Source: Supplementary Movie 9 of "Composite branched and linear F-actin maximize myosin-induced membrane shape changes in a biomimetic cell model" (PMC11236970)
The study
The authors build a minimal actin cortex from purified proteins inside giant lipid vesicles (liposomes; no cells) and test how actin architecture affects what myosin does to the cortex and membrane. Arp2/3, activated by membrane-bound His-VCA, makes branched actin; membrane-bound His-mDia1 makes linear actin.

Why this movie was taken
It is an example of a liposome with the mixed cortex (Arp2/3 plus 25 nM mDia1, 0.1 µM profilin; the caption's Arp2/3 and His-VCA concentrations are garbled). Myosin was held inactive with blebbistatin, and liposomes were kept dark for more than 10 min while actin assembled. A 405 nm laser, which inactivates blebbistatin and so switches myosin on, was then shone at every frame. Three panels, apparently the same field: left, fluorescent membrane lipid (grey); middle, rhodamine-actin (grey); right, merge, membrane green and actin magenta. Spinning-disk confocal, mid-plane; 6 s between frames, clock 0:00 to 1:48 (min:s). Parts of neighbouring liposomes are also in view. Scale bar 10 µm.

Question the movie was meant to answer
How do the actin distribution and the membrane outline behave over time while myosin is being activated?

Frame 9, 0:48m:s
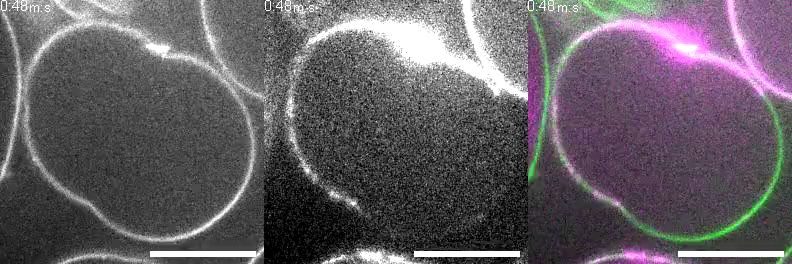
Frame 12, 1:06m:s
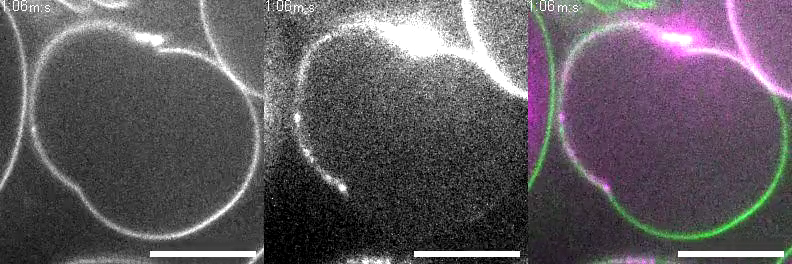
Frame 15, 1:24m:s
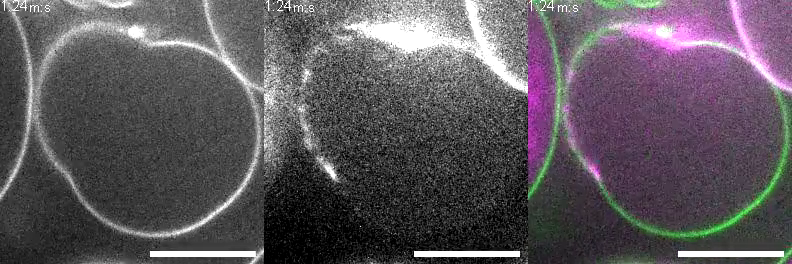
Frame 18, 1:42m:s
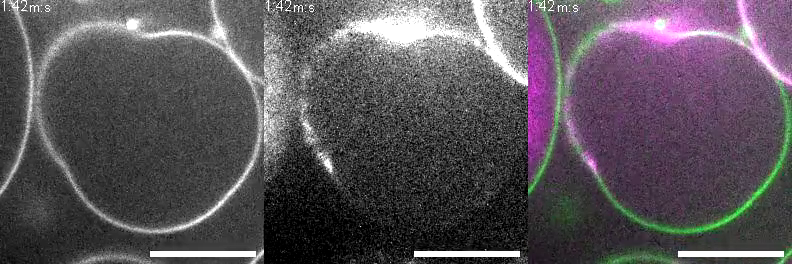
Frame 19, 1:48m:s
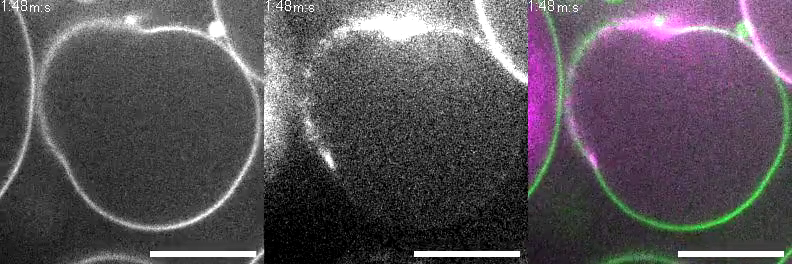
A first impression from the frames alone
The membrane neck sits at the free edge of the cortex, travels with it, and relaxes while the edge is still bound. Seen: from 0:48 the membrane kink coincides with the sharp actin edge. It moves with that edge as the cortex retracts, so the bare lobe grows at the expense of the covered one. From about 1:12 the kink becomes shallower although the compact actin end piece stays at the membrane. Inference: neck depth reports tension along the torn cortex (a line force at its free rim) more than the presence of attached actin. A torn cortex would then act as a moving, tension-dependent bleb neck. Established: in cells and liposomes, blebs form where cortex ruptures or detaches, usually with a more fixed neck.

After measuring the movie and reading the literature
Retracting actin edge carries a shallow membrane dent
In one artificial vesicle, one of its two retracting actin edges carries a shallow inward membrane dent that becomes about 30% shallower late in the movie, but a fainter dent was there before the edge arrived and the other, equally sharp edge has none.

The decisive tests of the proposed cause (cutting the cortex, turning myosin off after the tear, z-stacks, many liposomes) cannot be done with these files. The one that could be run went against it: dent depth and edge speed both fall with time (r = 0.84), but with the time trend removed they are unrelated (r = -0.09).

What is seen is real. Myosin activation pulls actin toward a clump and leaves a bare lobe. At the lower-left margin, in 11 of 11 frames from 0:48, an inward kink lies 0.5-0.85 um from the steepest actin rise and moves with it (r = 0.998). It becomes shallower, from about 0.25 to 0.17 um, while edge actin stays and brightens. A second measurement from the image gives 0.255 to 0.183 um, against a pixel-noise error of 0.004-0.009 um per frame. Membrane width and peak at the kink are unchanged, which argues against defocus, though a small tilt is possible. The dent is still present at the end.

Two results narrow the claim. A weaker dent is already there in frames 2-7, under membrane that still has actin; it deepens when the margin reaches it in frames 8-9. And the opposite edge, equally steep in frames 5-9, has no kink, including frames 5-7 with no neighbour in view beyond it. So 1 of 2 free edges in this liposome carries a dent. The reader's point that attached actin alone does not set neck depth is supported; that depth reports tension along the torn cortex is untested. By inference, a tension step alone would give two convex lobes, so hoop tension in the rim or a locally contracting patch is needed.

The other movies do not clearly repeat it: 0 of 5, with Movie 7 a loose match at a clump. The two single-nucleator movies have almost no concave outline, but neither showed such an edge.

The source paper shows this liposome in Supplementary Fig. 4d-f, where the dent is visible and not described. Its general account, a contracting membrane-linked cortex dents the membrane inward, is drawn in Fig. 5c, and strain levelling off is in Fig. 2k. PMC12139798 reports rupture-initiated blebs in actomyosin liposomes scored by negative curvature. What is left as new is small: one dent that co-travels with one margin and partly relaxes.

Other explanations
(a) The reader's reading, neck depth reports tension along the torn cortex, a line force at its free rim: about 0.2. For: the kink shallows while actin stays, so attached actin alone does not set depth (this half is supported). Against: 1 of 2 equally steep edges has no kink; the dent predates the edge; no link with edge speed after detrending. Inference: a step in in-plane tension alone leaves two convex lobes, so an inward kink needs hoop tension along the rim or a local contracting patch; one plane cannot separate these.
(b) Rotation, drift or focus as the cause of the shallowing: about 0.15. For: centroid drifts about 40 px, the upper left flank looks blurred, neighbours move. Against: mid-plane area 316-328 um2, width and peak at the kink unchanged. Without a z-stack this stays open.
(c) Contact with the left neighbour reshaping the flank late on: about 0.1. For: the kink moves toward it. Against: it forms far from it.
(d) Noise or tracing: excluded for the kink (seen by eye) and, for pixel noise, for the shallowing.

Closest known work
PMC11236970 (source; opened, figures viewed): same liposome, flow and inward denting by a membrane-linked contracting cortex (Fig. 5c); no tracking of a dent with an actin edge.
PMC12139798 (opened, passages only): nearest other paper. Actomyosin in liposomes; blebs start by cortex rupture or detachment and are scored by negative membrane curvature, with a Young-Laplace argument. Same: bare lobe with concave neck after the cortex fails. Different: the passages read do not track a neck that moves with a retracting edge or becomes shallower; its figures and movies were not seen.
PMC7349012 (opened): directed cortical flows in droplets; nothing on necks in the passages read.
PMC6375592 (opened): bleb shoulder geometry in Dictyostelium cells.
Search results only, not opened: PMC10043271 (cortex flow in spreading and rupturing liposomes), PMC8253594 (cofilin-1 at leader bleb necks).
Left as new: the co-travel and partial shallowing of one dent.

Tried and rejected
The kink search in a check locked onto the contact with the left neighbour (165-180 deg); its kink numbers are not used. Kink picks in frames 1 and 5 of a check (and therefore the frame 5 value of) are wrong. Right-edge concavity in frames 10-11 of a check is probably the trace jumping to the touching neighbour. Proposed link between relaxation and slowing of the edge: raw r = 0.84, lost after detrending, so dropped as evidence. Defocus: no change in width or peak at the kink. Rank statistics of actin in concave contour in other movies mix contacts and clumps and are not used as evidence.

